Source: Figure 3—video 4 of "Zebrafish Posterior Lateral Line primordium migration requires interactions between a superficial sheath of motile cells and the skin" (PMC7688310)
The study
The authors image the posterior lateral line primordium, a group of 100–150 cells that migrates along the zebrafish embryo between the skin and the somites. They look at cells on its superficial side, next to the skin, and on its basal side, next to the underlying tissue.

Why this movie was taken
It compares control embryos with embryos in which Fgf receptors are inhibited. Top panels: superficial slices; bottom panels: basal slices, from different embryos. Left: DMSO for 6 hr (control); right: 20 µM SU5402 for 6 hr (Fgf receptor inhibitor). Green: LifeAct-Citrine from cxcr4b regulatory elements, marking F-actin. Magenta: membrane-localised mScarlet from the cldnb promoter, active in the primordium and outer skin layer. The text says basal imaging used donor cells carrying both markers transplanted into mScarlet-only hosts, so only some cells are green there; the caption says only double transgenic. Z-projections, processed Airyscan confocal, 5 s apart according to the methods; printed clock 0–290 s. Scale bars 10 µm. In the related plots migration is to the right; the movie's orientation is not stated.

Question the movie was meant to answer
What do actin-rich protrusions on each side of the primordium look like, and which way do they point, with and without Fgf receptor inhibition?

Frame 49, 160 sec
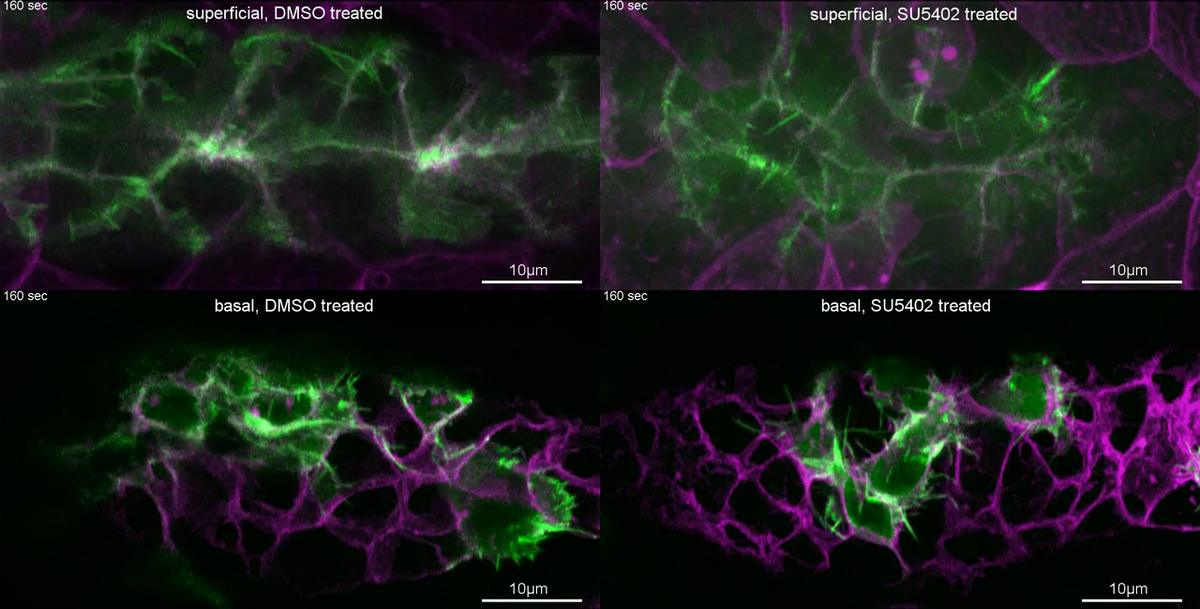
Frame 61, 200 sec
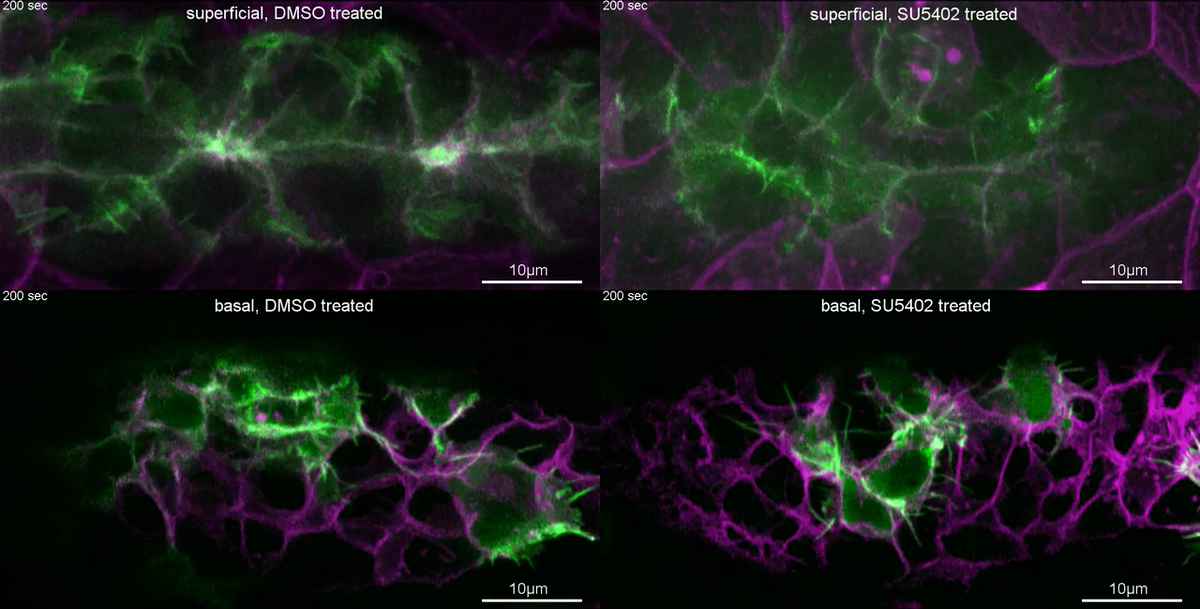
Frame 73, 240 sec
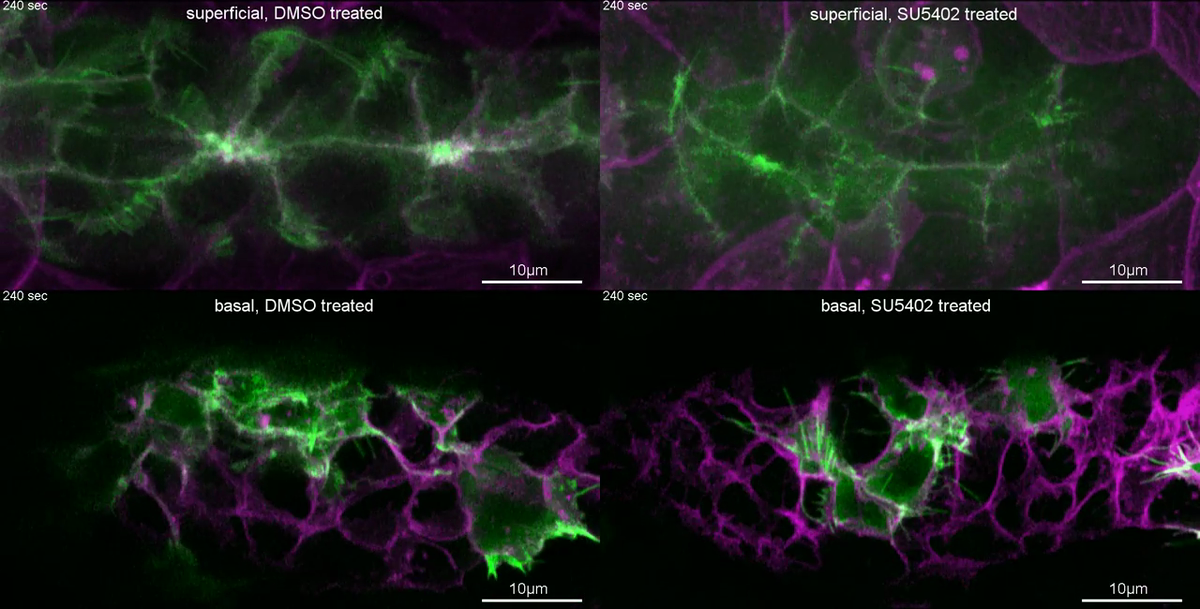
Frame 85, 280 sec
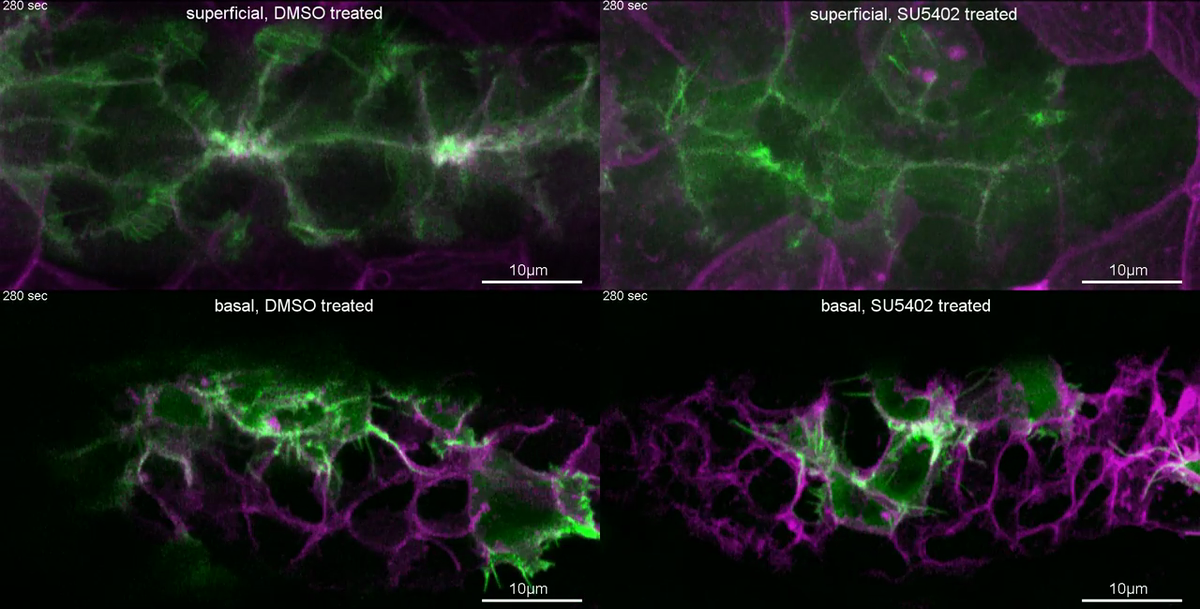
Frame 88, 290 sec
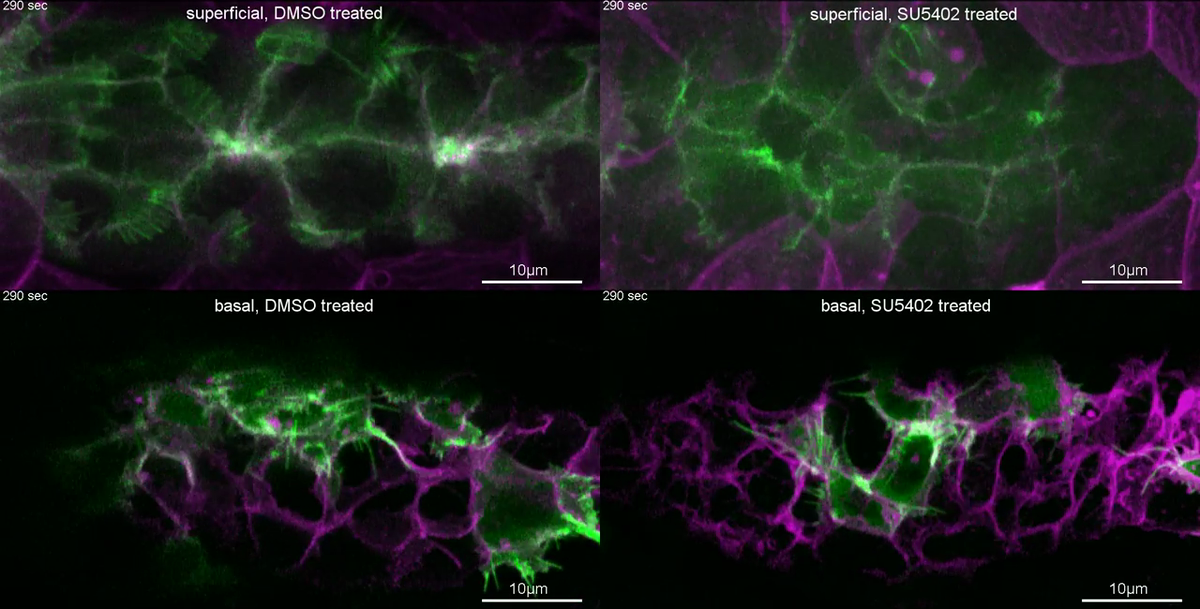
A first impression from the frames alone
An inhibited donor cell spreads long, curved LifeAct processes rearward under or across its neighbours. Seen: LifeAct flecks at the right edge become a star of spikes by about 180 s. They then lengthen into several curved, often mScarlet-positive processes pointing left and down, about 5-8 µm long at the end, and a second LifeAct streak appears lower at the same edge. They are among the longest protrusions in the panel and point against presumed travel. Inference: without Fgf receptor activity a front cell may lose front-rear polarity, or may be a cell turning, sliding under neighbours, or probing for a ligand source. The curvature suggests they follow neighbour borders or bend under load. The cell body is out of view, so its forward side is unknown.

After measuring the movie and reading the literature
Long backward actin processes without Fgf receptor signalling
In one fish embryo whose Fgf receptors were blocked, an actin-labelled cell at the edge of view grew thin, curved processes up to about 9 micrometres long against the normal direction of travel, one example of the loss of direction that the paper already plots.

The processes are real, in one cell of one inhibited embryo. A LifeAct-bright hub enters at the right border as a small star and then fans out into curved filaments reaching left and down over or under mScarlet-only neighbours. The leading tip advances about 6.6 µm in about 90 s and then withdraws slightly, while surrounding membranes shift only about 0.5 µm in the whole movie. The upper process is about 8-9 µm long, the lower about 5 µm. Both run near neighbours' borders, a simple reason for the curve; bending under load is untested.

What cannot be tested comes first. The cell's forward side is out of view, so this movie cannot say that it reversed or lost polarity. The right border is not the leading tip, since the primordium still spans its width there, so 'front cell' is a guess. Each condition has one embryo here.

What could be tested is whether this cell stands alone. I counted thin LifeAct processes by one automatic rule in both basal panels, over nine frames each; processes recur between frames, so counts are descriptive. In the control, 24 of 40 pointed right and 5 left. In the inhibited embryo, 22 of 70 pointed right and 28 left, and without the edge cell 22 of 60 right and 21 left. The rule found the edge cell too. The inhibited panel is therefore mixed in direction with or without this cell, and a second donor cell holds a long leftward process.

That is the paper's own result. Basal polarity is 'completely abolished' by SU5402, with this panel cited, and the angle plot for 783 protrusions in six embryos is filled on the rearward side. The source credits earlier work, Lecaudey et al. 2008, which I could not open.

Two counts go against a stronger claim. In an untreated intact embryo from another movie, 4 of 18 long detections also pointed left, unchecked by eye, so one long backward process does not prove a drug effect. And long processes were not more frequent under inhibition: 17 of 70, against 8 of 40 in DMSO and 18 of 44 in the intact embryo. I found no length plot for inhibited embryos in the paper, so that remains open, but this movie gives no support for longer protrusions. Probing for a ligand is untested, as neither ligand nor receptor was imaged. In sum: observation confirmed; loss of direction across the panel agrees with the published result; front-cell reversal, length change and mechanism are not shown.

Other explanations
(1) Cell reversing or moving rearward: the hub comes about 1 µm further into view; cannot be separated from spreading; 8%. (2) Ordinary occasional process, unrelated to the drug: 0 of 8 long DMSO detections but 4 of 18 in the intact embryo point left, and a DMSO donor makes a curved process of 4.9 µm; 10% as sole explanation. (3) Drift, focus or display artefact: progressive advance then slight withdrawal against nearly static neighbours argues against; 2%. (4) Probing for an Fgf or chemokine source: no ligand or receptor imaged, untested. (5) Curvature from following borders: the upper process runs along a neighbour's membrane and the lower arcs near one, 2 of 2 traced processes; bending under load untested. (4) and (5) are compatible with the main reading.

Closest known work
Nearest opened: PMC7688310 (source): same movie, same loss of basal direction, with counts. Left over: only this single cell's detail and the SU5402 lengths, which I did not find plotted. Lecaudey et al. 2008: not found, not opened; the source cites it for lost basal polarity on Fgf receptor inhibition with chemokine signalling intact. PMC5393887 (passages opened): SU5402 stalls the primordium and widens the Wnt domain; no protrusion measurement in those passages. PMC6704158 (passages opened): a model of filopodia and lamellipodia at leading cells, no Fgf inhibition there. PMC9203819 (abstract only): Drosophila Fgf cytonemes, a lead only.

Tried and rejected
Drift as the cause (about 0.5 µm against about 6.6 µm advance). Duplicate frames (regular, harmless). Longer protrusions under SU5402: fractions of long detections do not favour it. Uniqueness of the edge cell: rejected, direction is mixed without it. Traces that strayed off the filament (mid SU5402 cell, DMSO rear-down, DMSO junction fibre) were dropped. The detector splits, branches and misses processes, takes some border-following fibres (overlay), and counts the same process in several frames. Searches on heparan sulphate and Fgf cytonemes found no matching primordium paper.

